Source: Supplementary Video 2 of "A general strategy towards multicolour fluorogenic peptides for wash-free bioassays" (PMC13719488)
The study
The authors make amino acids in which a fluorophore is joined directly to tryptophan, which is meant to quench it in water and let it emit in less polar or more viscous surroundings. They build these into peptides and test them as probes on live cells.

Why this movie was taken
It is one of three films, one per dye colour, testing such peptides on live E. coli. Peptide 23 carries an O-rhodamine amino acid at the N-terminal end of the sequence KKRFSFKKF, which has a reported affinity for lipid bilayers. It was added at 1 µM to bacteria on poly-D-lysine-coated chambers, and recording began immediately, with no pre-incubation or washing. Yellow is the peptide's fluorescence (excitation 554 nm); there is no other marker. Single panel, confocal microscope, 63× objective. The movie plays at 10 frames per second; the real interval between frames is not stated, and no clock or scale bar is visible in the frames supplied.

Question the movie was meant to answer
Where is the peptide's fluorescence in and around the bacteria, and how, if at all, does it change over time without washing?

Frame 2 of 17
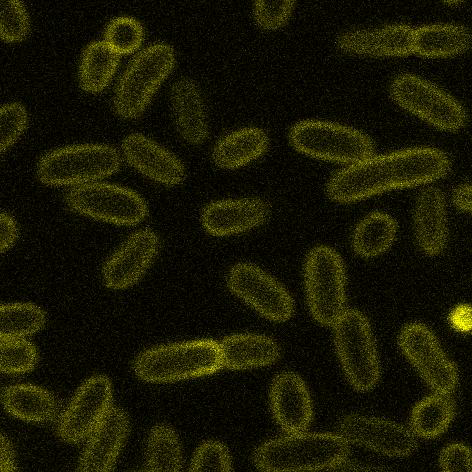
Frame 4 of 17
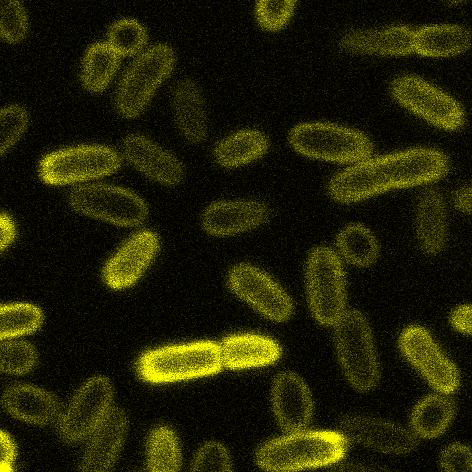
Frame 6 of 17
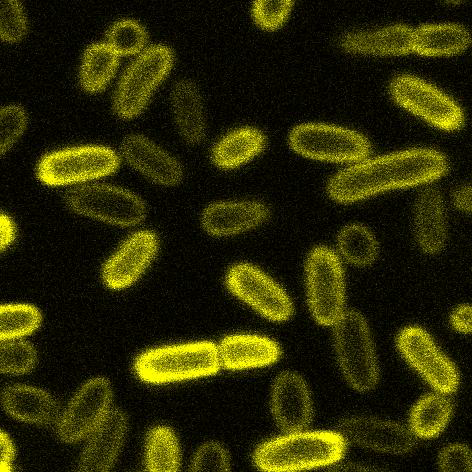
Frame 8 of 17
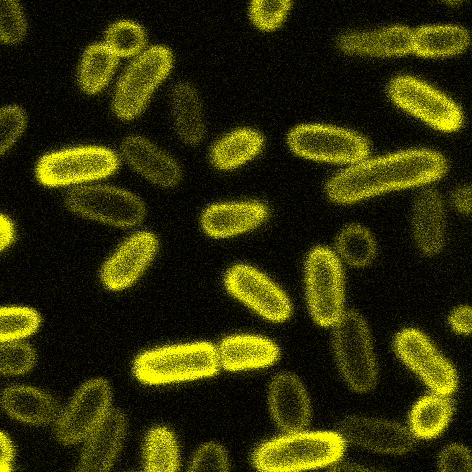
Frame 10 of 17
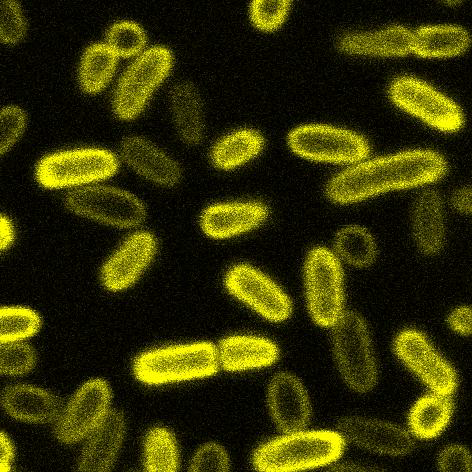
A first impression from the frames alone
Loading begins at one pole and moves along the envelope. Seen: in several separate rods one pole brightens before the sides and the far end; the bottom rod is clearest, with one bright cap at frame 3 and a nearly complete rim by frames 5-6. Only one of the two poles leads. Inference: a local outer-membrane breach followed by spread in the periplasm or along the membrane fits; so does a binding zone that grows from a pole. The choice of pole may follow pole age or a recent division site, which the movie cannot tell. The background predicts lipid affinity but no polar start.

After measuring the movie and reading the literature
Peptide loading sometimes starts at one cell end
After a faint even coating, about a quarter of the E. coli cells that brighten with the glowing peptide (11 of 42 in three films) clearly brighten at one end first, and in 7 of those 11 the rest of the cell then catches up.

Two limits come first. No reporter, z-stack or control movie exists, so a membrane breach is untested; and Fig. 3b, the printed stills of this experiment, was not available to view.

Peptide 23 first coats every bacterium with a weak rim (frame 2). Cells then brighten at different times. In the bottom-edge rod the right end triples between frames 2 and 3 while the left stays put (x3.29 against x1.08); by frame 6 the far end has largely caught up. The oblique rod (x2.59 against x1.26) and a left-hand rod that the first reader did not list (x1.78 against x1.10) behave alike. The central rod is moderate and the cluster rod marginal. So two of the four named rods are clear.

Across the three movies, 11 of 42 rising cells show a clear one-end lead: 3 of 15 with peptide 23, 6 of 16 with peptide 24, 2 of 11 with peptide 22. The lead then halved or better in 7 of the 11, and grew in one. My stricter-looking count of 31 of 42 used a null that excluded large changes by construction; against the looser null of a check only five cells exceed the largest chance value. A single touching pair was first brightest at its junction. A one-end start is thus real in some cells, and not general. A front moving along the outline was not measured, and in Video 3 the bright cap fills the cell body too.

Two results count against a simple reading. Leading ends point up-screen more than down (23 to 6), and in Video 3 the leading end was initially the dimmer one in 11 of 12 cells. Both hint that tilt, focus or a field gradient contributes to small leads. They do not readily explain an even rim whose one end triples and whose other end then follows, nor the near-horizontal strong cells.

The best reading, by inference, is a local opening of the outer membrane followed by spread of the peptide. That kind of event is known: rhodamine-LL-37 coats E. coli weakly, then brightens from the septum and spreads through the periplasm (PMC5509375), and cecropin A is described as acting at the septum and one endcap (PMC8880245). What remains new is the case, a nine-residue probe sequence used with three dyes. The source passages I read report wall staining and signal-to-noise only. Two key original papers could not be opened, so the novelty is modest. The practical point is a caution: brightness here may partly reflect envelope opening.

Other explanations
1. Tilt or focus change: about 15% as main cause, and probably a contributor to small leads. For: in Video 3 the leading end was the dimmer one in frame 2 in 11 of 12 cells passing the strict null, as a tilted cell regaining focus might show; some leads persist. Against: in cell 41 the rim is even in frame 2 (-0.08), changes by 1.12 and relaxes; one end of several cells doubles or triples while the other barely moves.
2. Polar preference of the probe (lipid composition or wider polar periplasm) without a breach: about 10%. Against: the leading pole was brighter in frame 2 in only 6 of 11, 1 of 12 and 3 of 8 cells, and only one pole leads.
3. Raster order or a field-wide gradient of peptide or light: about 7%. For: leading ends point up-screen in 23 and down-screen in 6 of 31 cells (p=0.002, post hoc); unexplained. Among the 12 strongest it is 7 up, 4 down. Against: 6 of those 12 are nearly horizontal, where line-by-line scanning cannot split the ends.
4. Bleed from a bright neighbour: about 3%; possible in touching cells (Video 3 cell 11), not in main 26. Whether leading ends are nearer to neighbours was not measured.

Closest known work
NEAREST OPENED: PMC5509375 (passages): rhodamine-LL-37 on single E. coli; same weak uniform coat, then a dequenched band starting at the septum and spreading through the periplasm, scattered onsets. Differs: 37-residue peptide, septal start, growing cells, reporters for both membranes. Left as new: the sequence KKRFSFKKF with three dyes, and starts mostly at one cell end.
PMC8880245 (opened, passages): states that cecropin A permeabilises the outer membrane at the septal region and the inner membrane at one endcap; melittin bubbles at the septum; periplasmic GFP gathers at endcaps with a defensin. Differs: reporters, not spread of a labelled peptide.
PMC11292251 (opened, passages): rhodamine-nonaarginine, rim staining then entry with scattered onsets; no polar start in passages returned.
PMC13420454 (opened, passages): timing of outer and inner membrane permeabilisation; periplasm larger at poles.
Not openable: PMC3813965 (Rangarajan 2013, 'Localized permeabilization of E. coli membranes by the antimicrobial peptide Cecropin A'), PMC3080975 (Sochacki 2011) and PMC4733415 (review); known here only by citation.

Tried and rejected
The polarity measure at the frame of largest whole-cell jump diluted the effect, because an end can rise a frame earlier; replaced by first end rise. That test selects on an end rise and its null is truncated, so its '31 of 42 cells' is set aside in favour of 11 of 42. Drift and saturation were rejected. Raster order was rejected only for near-horizontal strong cells; the up-screen bias and the dim leading ends of Video 3 remain unexplained. Pole age and periplasm against membrane cannot be resolved.

